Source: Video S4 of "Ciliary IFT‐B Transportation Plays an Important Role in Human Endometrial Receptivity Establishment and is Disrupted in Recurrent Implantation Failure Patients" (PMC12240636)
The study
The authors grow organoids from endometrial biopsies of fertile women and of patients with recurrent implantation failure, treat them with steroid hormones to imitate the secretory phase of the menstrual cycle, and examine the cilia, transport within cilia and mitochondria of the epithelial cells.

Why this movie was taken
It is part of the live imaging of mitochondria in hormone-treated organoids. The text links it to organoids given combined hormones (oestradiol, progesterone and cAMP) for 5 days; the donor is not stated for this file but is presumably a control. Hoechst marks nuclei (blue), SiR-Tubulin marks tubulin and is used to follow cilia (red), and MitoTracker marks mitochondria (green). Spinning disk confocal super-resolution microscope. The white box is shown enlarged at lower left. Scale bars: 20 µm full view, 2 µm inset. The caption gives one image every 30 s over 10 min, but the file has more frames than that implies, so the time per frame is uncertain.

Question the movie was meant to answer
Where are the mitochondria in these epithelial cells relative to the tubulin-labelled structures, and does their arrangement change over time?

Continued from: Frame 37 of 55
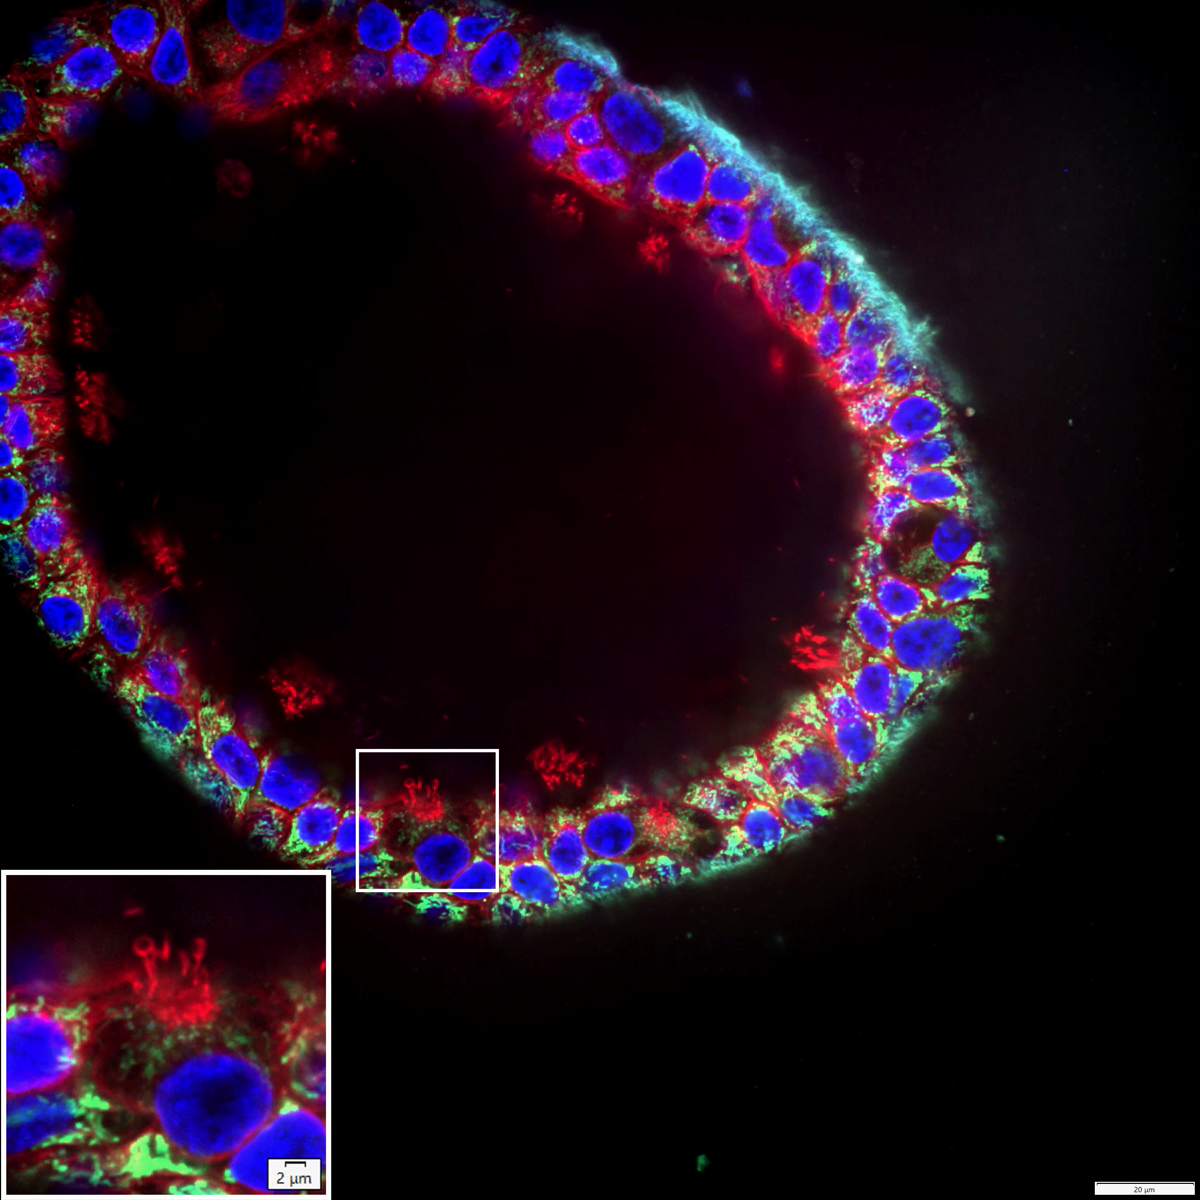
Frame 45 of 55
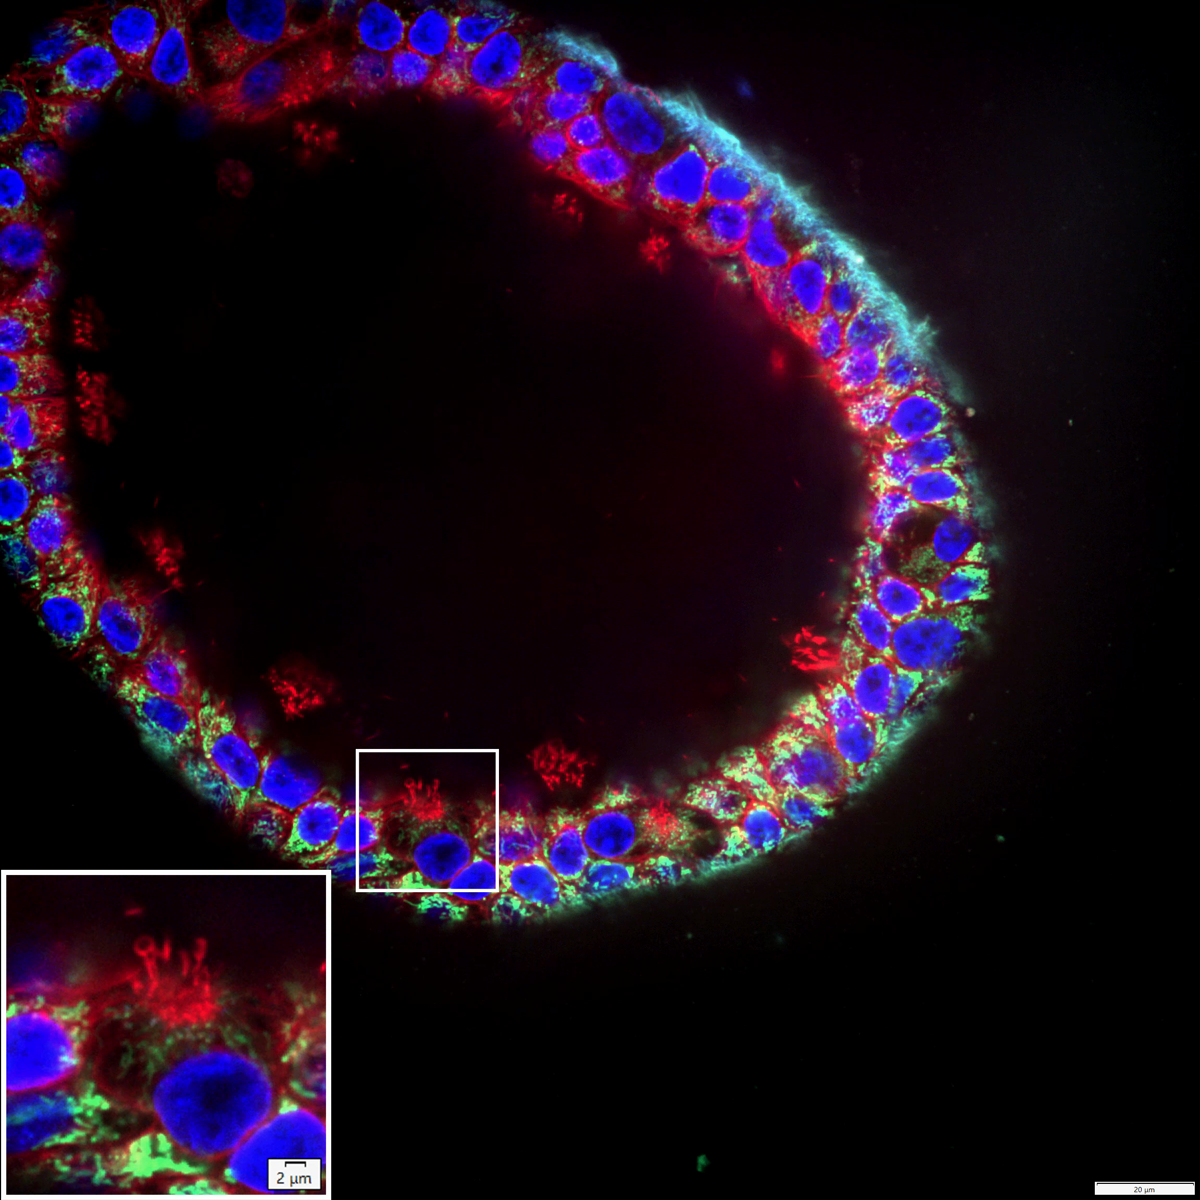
The multiciliated cell continues to reshuffle its mitochondria beneath the cilia: a few dim threads between the apical tubulin band and the nucleus change outline, but none enters the cilia. The nucleus now edges toward the apex, by roughly 0.2–0.3 µm, while the band stays in place, so the mitochondrial zone begins to narrow from its nuclear side. Cytoskeletal pulling or pressure from the cells beneath could move the nucleus; drift in focus or a small rotation could contribute.

In the flatter neighbouring cell, the tangle stays open: its diagonal strand dims and a separate curved thread becomes clearer, with no return to a continuous cluster. This could be progressive separation, bending, or threads leaving the optical plane. In the cell beneath the nucleus, the mass keeps its slit and two arms, and its edge becomes more ribbed.

The looped and straight cilia keep their poses, as do other tufts around the lumen. It is unlikely that many beating cilia would be caught at the same phase each time, so the stillness is probably organoid-wide in this plane, whatever its cause.

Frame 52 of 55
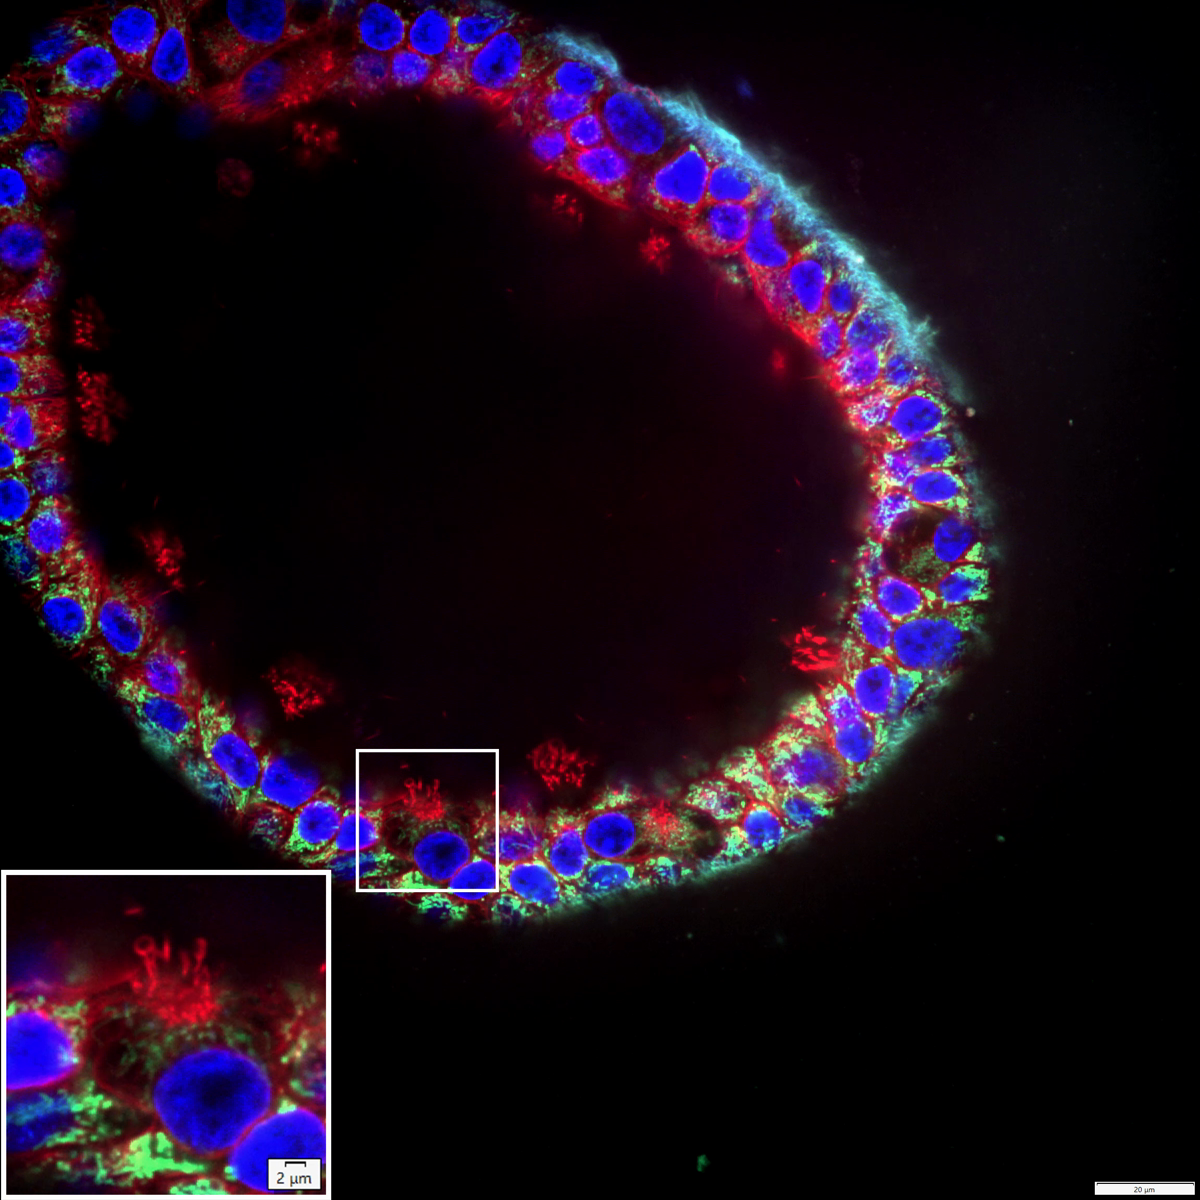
The multiciliated cell's nucleus moves another roughly 0.4 µm toward the apex, and its basal side follows, so the nucleus shifts rather than only swelling in the plane. The apical tubulin band stays put, and the space between them is now about 2.5 µm. The mitochondria remain in this shrinking zone and beside the vacuole-like space; threads change outline, but none enters the cilia. The cell therefore keeps the population next to the ciliary base as the nucleus approaches, probably by tethering to apical structures or by crowding, while individual mitochondria remain mobile.

In the flatter neighbouring cell, the tangle remains a set of loops, short pieces and puncta rather than one cluster, and looks less and less like its starting form. In the cell beneath the nucleus, the outer edge of one arm frays and the base stretches out along the cell, as the nucleus above withdraws slightly. Bending, sliding, fission and passage through the optical plane all remain possible.

The looped and straight cilia still keep their poses. With no visible beating, closeness to the ciliary base shows where mitochondria reside, not that they are fuelling ciliary movement here.

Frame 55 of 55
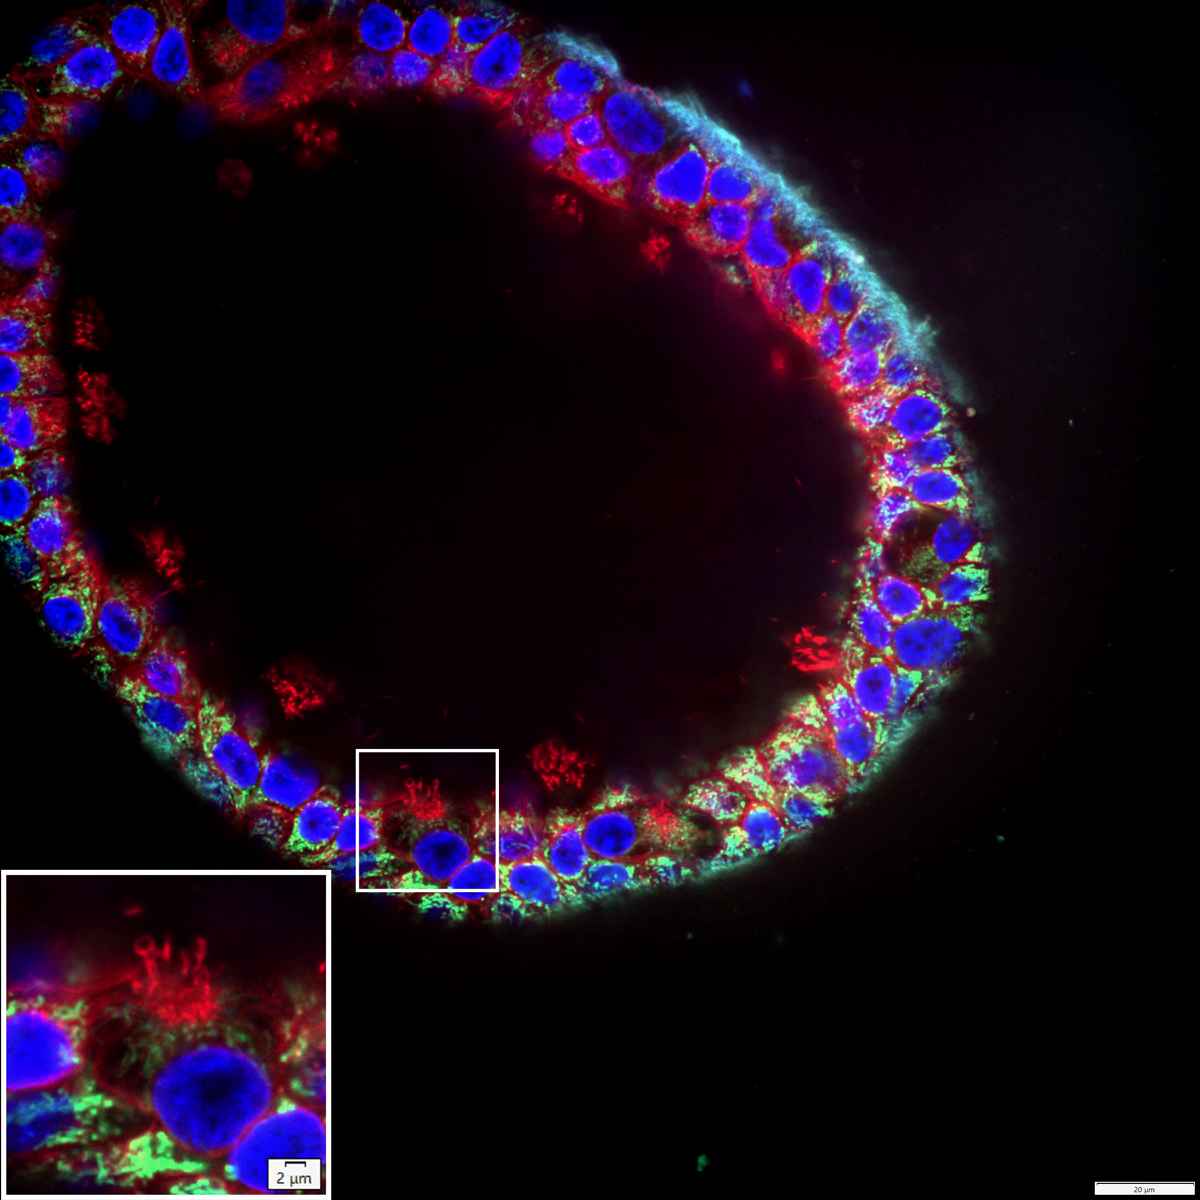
The multiciliated cell finishes with its mitochondria still beneath the apical tubulin band, over the nucleus and beside the vacuole-like space. Over this short interval only a few change outline, and none enters the cilia. The nucleus creeps a further 0.2–0.3 µm toward the apex, so it ends about 1 µm closer than at the start and the zone between band and nucleus has narrowed from roughly 3.5 to 2 µm. The bright mitochondria of the flatter neighbour and the mass beneath the nucleus shift slightly at their edges, with no clear new gathering or spreading.

Across the movie, the population therefore keeps its place against the ciliary base while individual mitochondria rearrange locally, probably through short motor-driven movements limited by tethering or crowding, and the nucleus closes in from below. The cilia, looped one included, still hold their poses, so the movie shows mitochondria lying close to the ciliary base but cannot test whether they supply ciliary beating. Without an untreated or patient organoid alongside, it also cannot show whether hormones established this arrangement or whether it differs in implantation failure.

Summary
This hormone-treated endometrial epithelium forms a closed cyst, with multiciliated cells extending tufts into the lumen among cells without visible tufts. In the enlarged multiciliated cell, small, dim mitochondria lie between an apical tubulin band, which probably contains the ciliary bases, and the nucleus. They kept that position from frame 1 to frame 55 (about 10 min by the caption; the file holds only 46 distinct images, some repeated, so time per frame is uncertain), while individual puncta and threads changed outline. Short motor-driven movements limited by tethering or crowding would explain this, but neither was observed directly. Mainly after about frame 37, the nucleus moved roughly 1 µm toward the cilia, and the zone narrowed from about 3.5 to 2 µm over the movie.

Brighter mitochondria beneath and beside this cell also remodelled. An arch under the nucleus kept its central gap, which opened through the roof by frame 30 to leave two arms joined at the base; their edges then frayed. The neighbouring tangle opened progressively into separate pieces and did not regather. The ciliary tufts largely kept their poses, with no sign of beating.

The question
Partly answered. In the enlarged multiciliated cell, mitochondria lie below the cilia and the dense apical tubulin, above the nucleus and around a vacuole-like space; none is visible inside a cilium. Neighbouring cells hold theirs around the nucleus and basally. Frames 1, 16, 30, 45 and 55 show this layout persisting, with local rearrangement, at most a shift of a few tenths of a micrometre and no long-range transport toward the cilia. Allowing for contrast, the ciliated cell's pattern changes about as much as the neighbouring tangle and more than the mass beneath, though noise inflates change in the dim cell. A single plane cannot separate movement, fusion, fission and focus change, nor resolve contact with individual microtubules. Several round puncta also give Hoechst-channel signal, so not all need be mitochondria. The movie also cannot show whether hormones caused the arrangement or whether it powers cilia.

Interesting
1. The enlarged ciliated cell and another apparently ciliated cell nearby hold small, rounded mitochondria around dense apical tubulin, and each has a dark, vacuole-like space; only the enlarged cell's mitochondria are dim. In airway epithelium, ciliated cells likewise have smaller mitochondria than secretory cells, clustered apically (PMC10927548). Punctate form could mark a ciliated-cell state, or stress, or include lysosomes. The pattern is fairly clear in two cells, its meaning uncertain. Test with TMRM, TOM20, LAMP1 and FOXJ1 staining, and electron microscopy.

2. The cilia stay still, and one has a persistent looped end. Immature axonemes, taxane stabilisation by SiR-Tubulin or a defect could contribute. I am fairly confident of the stillness at this sampling, not its cause. Test with label-free high-speed imaging before and after dye, then electron microscopy.

3. The ciliated cell's nucleus approaches its apex while its apical band stays almost fixed, and its mitochondria remain in the shrinking gap. The apical and lower edges move together, which suggests displacement, but focus change or rotation could contribute. Cytoskeletal forces could move it, or neighbours could push from below. I am fairly confident of the in-plane shift, not its cause. Test with volumetric imaging, fiducial markers, and myosin or microtubule inhibitors.

